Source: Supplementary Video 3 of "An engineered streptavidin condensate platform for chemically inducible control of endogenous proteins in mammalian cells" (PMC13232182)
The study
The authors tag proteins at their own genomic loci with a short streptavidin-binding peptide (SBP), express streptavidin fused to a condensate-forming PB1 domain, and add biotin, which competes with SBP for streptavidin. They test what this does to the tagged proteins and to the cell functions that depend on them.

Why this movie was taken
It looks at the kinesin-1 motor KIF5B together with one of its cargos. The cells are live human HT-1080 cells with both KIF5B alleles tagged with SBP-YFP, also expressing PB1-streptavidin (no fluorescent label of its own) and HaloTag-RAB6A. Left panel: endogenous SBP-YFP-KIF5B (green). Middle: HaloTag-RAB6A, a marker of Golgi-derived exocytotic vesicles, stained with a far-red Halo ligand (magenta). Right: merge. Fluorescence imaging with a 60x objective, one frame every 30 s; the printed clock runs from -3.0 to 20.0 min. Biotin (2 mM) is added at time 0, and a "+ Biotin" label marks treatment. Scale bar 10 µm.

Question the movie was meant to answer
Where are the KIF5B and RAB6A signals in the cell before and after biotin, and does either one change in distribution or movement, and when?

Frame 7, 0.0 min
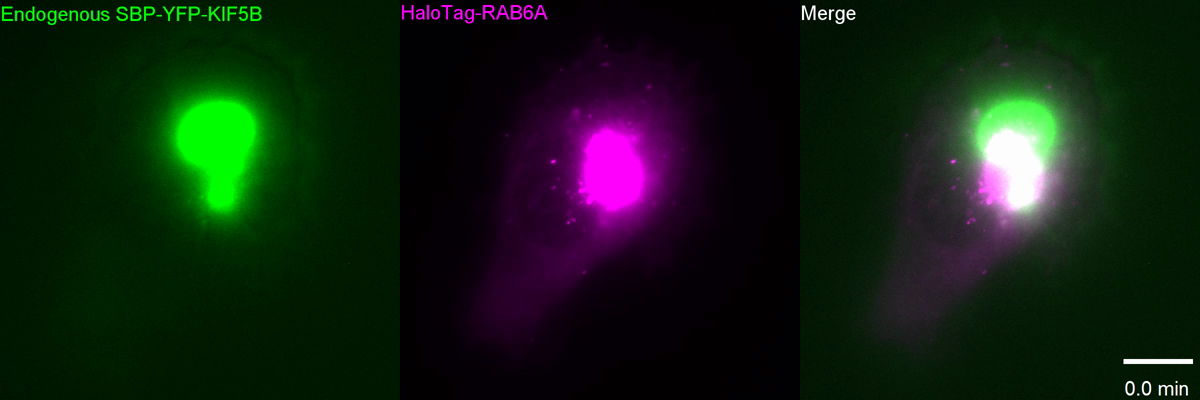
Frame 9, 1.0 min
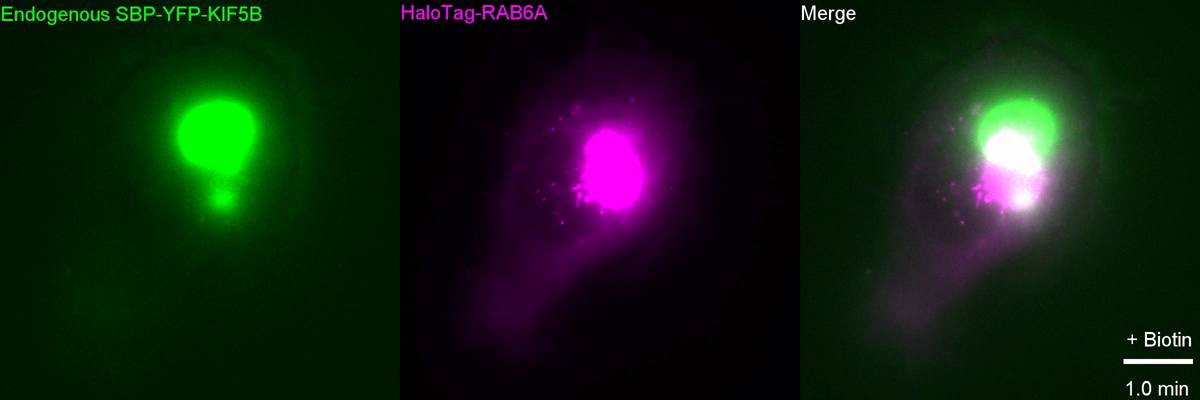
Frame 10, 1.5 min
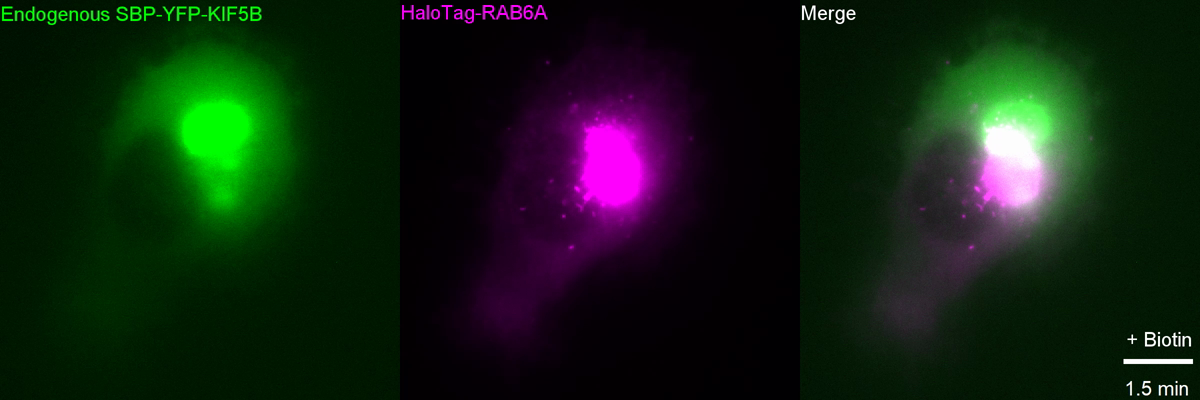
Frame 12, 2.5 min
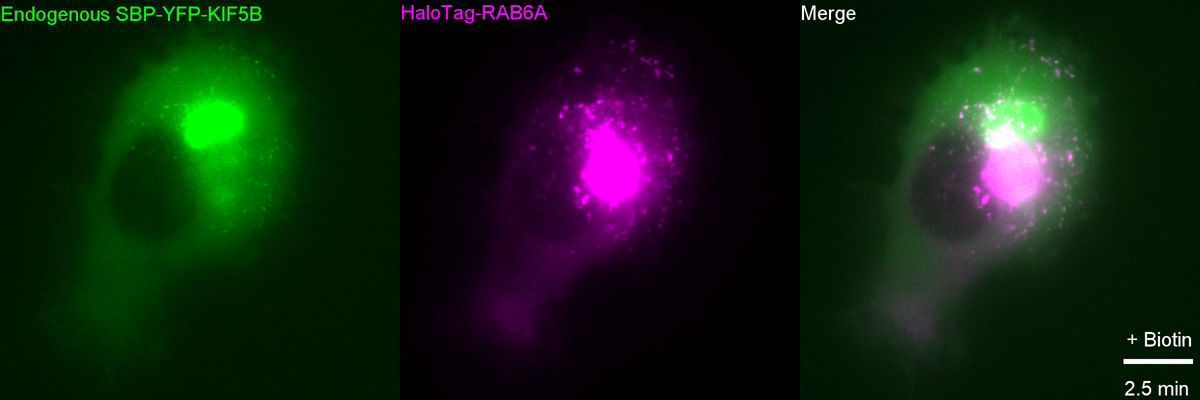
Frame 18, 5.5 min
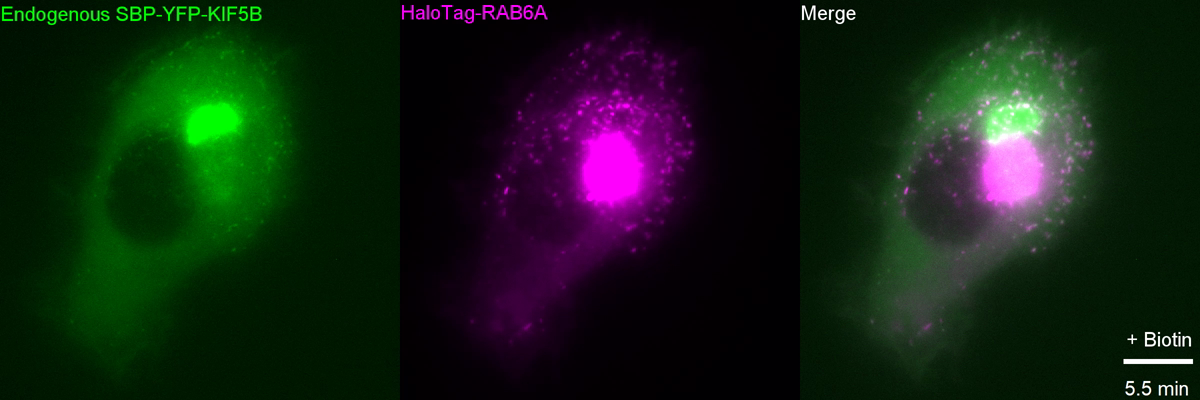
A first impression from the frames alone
RAB6A carriers surge within about one frame of KIF5B flooding the cytoplasm, as if preformed carriers were waiting for motor. KIF5B is plainly cytoplasmic at 1.5 min while the cargo is still at baseline. By 2.0 min many RAB6A spots surround the Golgi and condensate, and by 2.5 min some reach the margin. Such a short lag fits carriers or export sites that were already formed and lacked only motor, because a slow restart of carrier production would probably take longer. It would place the block imposed by KIF5B capture at departure rather than at formation. A coincident focus or shape change at 1.5 to 2.0 min is a competing explanation.

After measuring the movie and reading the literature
Golgi carriers surge as captured kinesin is freed
In the one cell filmed, freeing trapped kinesin-1 was followed within about half a minute by dozens of Golgi-derived carriers that bore the motor and spread outward; whether they were already waiting or were made on the spot could not be tested.

First, what is missing: nothing here tests whether the carriers existed before biotin. That needs labelled Golgi carriers, fast tracking and an unsaturated Golgi. The finding rests on one release event in one cell.

Kinesin-1 (KIF5B) carries RAB6A vesicles from the Golgi to the cell edge. Here it is locked in a condensate until biotin frees it. The reader saw the cargo surge one frame after the motor flooded the cytoplasm and inferred that ready-made carriers had been waiting.

The observation holds. KIF5B reaches the cytoplasm between 1.0 and 1.5 min. RAB6A spots stay at 14-30 through 1.5 min, then number 55, 82 and 100 over three frames; the first step is 6.4 standard deviations above the earlier frames. Spots rise first within 6 um of the Golgi and 30-60 s later beyond it. At 2.0 min 58% carry a KIF5B punctum, against 10% at offset positions. Margin sharpness shows no step then. One correction: the Golgi-linked signal already shifts toward the condensate at 1.5 min.

The interpretation cannot be decided. A lag under a minute fits stored carriers but also fast pulling and cutting of tubules. In favour of storage, the net gain (70, then 54 per min) is about five times the 12.5 per min reported for HeLa Golgi, and Fig. 2k, read by eye, shows about 105 peripheral vesicles after release against 55-70 in never-captured cells. Against it: that rate comes from another cell type and method; one cell near 275 lifts the Fig. 2k mean and at least one released cell stays near 30; the later decline shrinks from 121 -> 49 to 162 -> 106 (9 to 20 min raw; 8.5 to 20 min corrected) if bleaching was 4% per min; spots widen, so some defocus or clustering is possible; and kinesin knockouts secrete normally, fusing carriers near the Golgi, so a standing backlog is not expected. The surge is strongest over the condensate, but freed motor is also densest there.

Fig. 2k controls make biotin alone unlikely. No other movie shows RAB6A. KIF5B puncta appear with strong release in the one KIF5B-only movie, and neither dynein movie shows a one-frame jump.

The surge is the paper's own result, and Fig. 2a already labels stalled vesicles. The nearest outside paper, PMC7710357, had concluded from knockouts that kinesin-1 is not essential for carrier formation. What is left as new is the timing, spatial order and net rate after acute release, in one cell. I would call it an ordinary but well-resolved example of a known idea.

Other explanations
1. New carriers pulled and cut as soon as motor returns, about 35%. For: earlier work cited for kinesin-1 pulling Golgi tubules; wider spots at 3-4.5 min. Against: needs about 5 times the published exit rate, itself a weak comparison.
2. Carriers held on or against the condensate, about 10%. For: north sector gains most (8 -> 22 against south 3 -> 8); 67% of the saturated Golgi overlaps the condensate footprint. Against: local KIF5B is also far higher there (209 against 75 grey levels), which explains the bias equally; spots also arise east and south; specks at 1.5 min are barely above baseline.
3. Focus or shape change as main cause, about 5%. For: Golgi signal shifts north at 1.5 min, tail brightens at 2.0-2.5 min, spots widen. Against: near-then-far order, KIF5B on the new spots, no step in margin sharpness.
4. Biotin or imaging alone. Against: Fig. 2k shows no change with biotin in empty-vector cells or wild-type cells with condensates, nor without biotin in captured cells (n = 10 per group).

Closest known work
PMC13232182 (source, opened): same surge and endpoint counts in 10 cells; no onset lag or exit rate.
PMC7710357 (passages opened), nearest on the idea: KIF5B is the main Rab6 vesicle motor; without four kinesins secretion efficiency is normal and fusion occurs near the Golgi; kinesin-1 judged not essential for carrier formation. Chronic knockout, no acute release.
PMC5665954 (passages opened): RAB6 exit at 12.5 per min from about six hotspots; fission by myosin II and KIF20A, transport by KIF5B.
PMC6605799 (passages opened): KIF5B depletion slows RUSH carriers; biotin releases cargo, not motor.
PMC8353518 (abstract only): inducible kinesin-cargo coupling.
Left as new: only the onset timing, near-to-far order and net rate after acute KIF5B release, in one cell.

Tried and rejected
Specks over the condensate at 1.5 min as first carriers: dropped, barely above baseline. Ruling out bleaching for the late fall: withdrawn as firm; a decline survives 2-4% per min correction but shrinks, and steady nuclear-region signal is mostly out-of-focus light. Spot width as proof against focus change: weakened, widening can be defocus. Golgi depletion: saturated, so the fall in saturated area (3412 -> 2821 px) is not mass. Pre-biotin drift: counts already fall 30 -> 18 then rebound to 28 before the surge. Stored vesicles before biotin: hidden by Golgi halo. Acute kinesin-1 release giving a Golgi export burst: not found beyond the source (open literature only).

